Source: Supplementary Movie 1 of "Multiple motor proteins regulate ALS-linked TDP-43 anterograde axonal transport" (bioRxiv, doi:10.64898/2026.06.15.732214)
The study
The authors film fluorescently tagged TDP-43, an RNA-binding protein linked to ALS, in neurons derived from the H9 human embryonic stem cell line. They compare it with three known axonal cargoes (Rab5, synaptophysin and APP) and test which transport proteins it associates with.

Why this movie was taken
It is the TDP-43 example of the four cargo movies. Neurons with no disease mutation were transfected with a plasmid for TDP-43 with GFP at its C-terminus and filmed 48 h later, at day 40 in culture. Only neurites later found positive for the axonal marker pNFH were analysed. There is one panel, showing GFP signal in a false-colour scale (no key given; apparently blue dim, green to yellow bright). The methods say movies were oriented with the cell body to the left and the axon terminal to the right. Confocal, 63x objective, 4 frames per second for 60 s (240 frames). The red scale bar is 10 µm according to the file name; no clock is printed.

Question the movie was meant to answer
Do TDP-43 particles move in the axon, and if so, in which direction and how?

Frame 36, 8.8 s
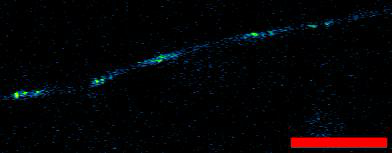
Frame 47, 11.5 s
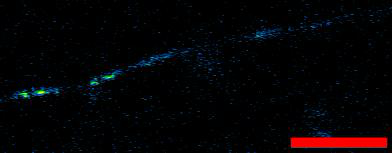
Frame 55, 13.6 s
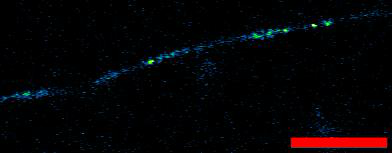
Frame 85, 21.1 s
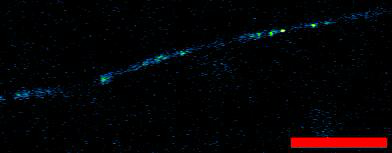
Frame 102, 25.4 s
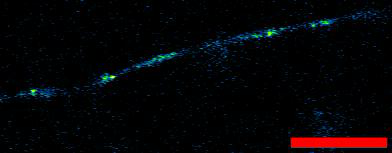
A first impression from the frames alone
The travelling granule may have been released from, and returned to, one site rather than passing through it. Seen: a granule approaches the outer fixed site up to 11.3 s, all bright cores there are lost at 11.5 to 11.8 s, and a third peak then emerges on the terminal side by 13.1 to 13.6 s. It travels out, reverses about 1 µm short of the most distal pair, and merges with the same outer site at 25.4 s. Because the crossing itself is hidden, pass-through is not shown. Inference: the incoming granule may have fused with the site and a part of it left, a relay or split-and-return. That would make the site an exchange depot for TDP-43 granules. Pass-through by one granule is still the simpler reading.

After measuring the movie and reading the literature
TDP-43 granule passes one site, later stops there
In the one case filmed, a moving TDP-43 granule in a human axon most likely went past a stationary bright spot without a detectable lasting change in that spot, then turned back and stopped on or beside it about 12 seconds later; whether material was exchanged was not tested.

What could not be tested comes first: this is one granule in the one TDP-43 movie, with display-coloured intensities and no photoconversion. Identity across the crossing and exchange of material are therefore inferred or open.

The observation stands. A bright particle approaches a stationary spot, the region dims for about 1.75 s, a particle emerges on the terminal side, turns back about 1.1 µm short of the distal pair and rejoins the spot near frame 100. Dimming affects other spots too, suggesting focus drift.

Lines fitted before and after reach the site within 0.2 s of each other (95% CI -0.65 to +0.70). Simulated stops show that only a halt of about 1 s or longer would be recognised, and the weak positions in the dim frames suggest slowing (0.27 µm/s) followed by faster movement (1.16 µm/s). A brief halt at or near the site is quite possible.

The granule is as bright after the crossing as before (596 and 581), although dimmer later, while wandering (386). The spot shows no lasting change (ratio 1.01, CI 0.80-1.15), but this permits transfer of up to roughly a quarter to 40% of a granule. Immediately after the crossing the spot read 1.21 (0.99-1.30), when one distal spot had also brightened 1.31-fold. At the return the spot rose 1.53-fold (1.36-1.81), the corridor fell to 0.71, and the distal spots did not rise; the other neighbour rose 1.18. Focus can produce steps of this relative size, so the matched corridor loss carries the argument. The added signal was no longer detectable at f167-195 (1.06, 0.95-1.29), with no similar departure found on the terminal side.

I favour outward pass-through (about 75%) and a stop on or beside the site on return (about 85%). Partial relay (10%) and a swap of equal granules (12%) remain. Fusion and parking cannot be told apart, and the nature of the site is unknown.

In other cargoes, crossing or parking was seen by eye in 2 of 3 movies and a relay in 0 of 3, without brightness tests. The paper's Fig 2A kymograph draws crossings and a reversing path rejoining a stationary track; Figs 1 and 3 give fractions and velocities only. The nearest work I opened shows axonal β-actin mRNA passing or docking at actin patches. What is left as new is a single TDP-43 example. The depot idea is not supported by the first crossing, and not excluded.

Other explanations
(1) Fusion with part released (relay): about 10%. For: slowing near the site and 1.21 transient. Against: no lasting net change. Sensitivity is modest: the CI 0.80-1.15 permits a loss of about 660 or gain of about 500 units, up to roughly a quarter to 40% of the granule's 1742-2688 units, so smaller transfers are not excluded.
(2) Like-for-like swap: about 12%. Brightness cannot exclude it; it needs matched brightness and close timing.
(3) Two unrelated particles: about 3%; same coincidences needed.
(4) Focus alone explains the f100 step: about 10%. For: x257 rises 1.18 and other spots step on refocus. Against: x313 and x327 do not rise and the corridor empties.
(5) Fusion versus side-by-side parking after return: cannot tell; site lateral position 0.08±0.12 before and 0.26±0.14 px after.
(6) Second departure during the later dim spell: a line search terminal-ward of the site gives at most 80 at f150-198, against 427 for the known departure and null windows up to 75, so none of similar brightness is found on that side in visible frames; cell-body-ward departure, dispersal and defocus are untested.

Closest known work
NEAREST: PMC9804286 (opened, passages): axonal β-actin mRNA travels by directed runs and stochastically docks at actin patches; other particles pass without docking. Same: pass or dock. Differs: mRNA, actin patches, not one particle doing both at one TDP-43 spot.
PMC9133736 (opened, passages): TDP-43-GFP axonal granules classed stationary, oscillatory or motile in both directions. Same cargo; no stop at another granule in the passages read.
PMC5563073 (opened, passages): RNA granules in retinal axons are bidirectional and dock at branch sites.
PMC6639396 (opened, passages): mRNA granules patrol dendrites, reverse, dock and undock.
PMC10088059: search opening only, not opened. PMC3939050: tried, not available.
LEFT AS NEW: only one example of a TDP-43 granule that apparently passes a TDP-43 spot and later stops on it.

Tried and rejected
Channel sum and green channel gave the same pattern as luma. Focus-covariate regression rejected: it gave +2513 in the dim spell f46-52, where no such gain is credible. Lateral offset cannot separate granule (-0.26±0.21 px) from site. The 20-frame step alone rejected as proof. The p values in a check assume independent frames and are replaced by block bootstrap. My earlier limit of a sixth to a quarter of a granule was too tight and is withdrawn. The line fits of a check used only well-fitted frames and leave out the dim frames, which show slowing.

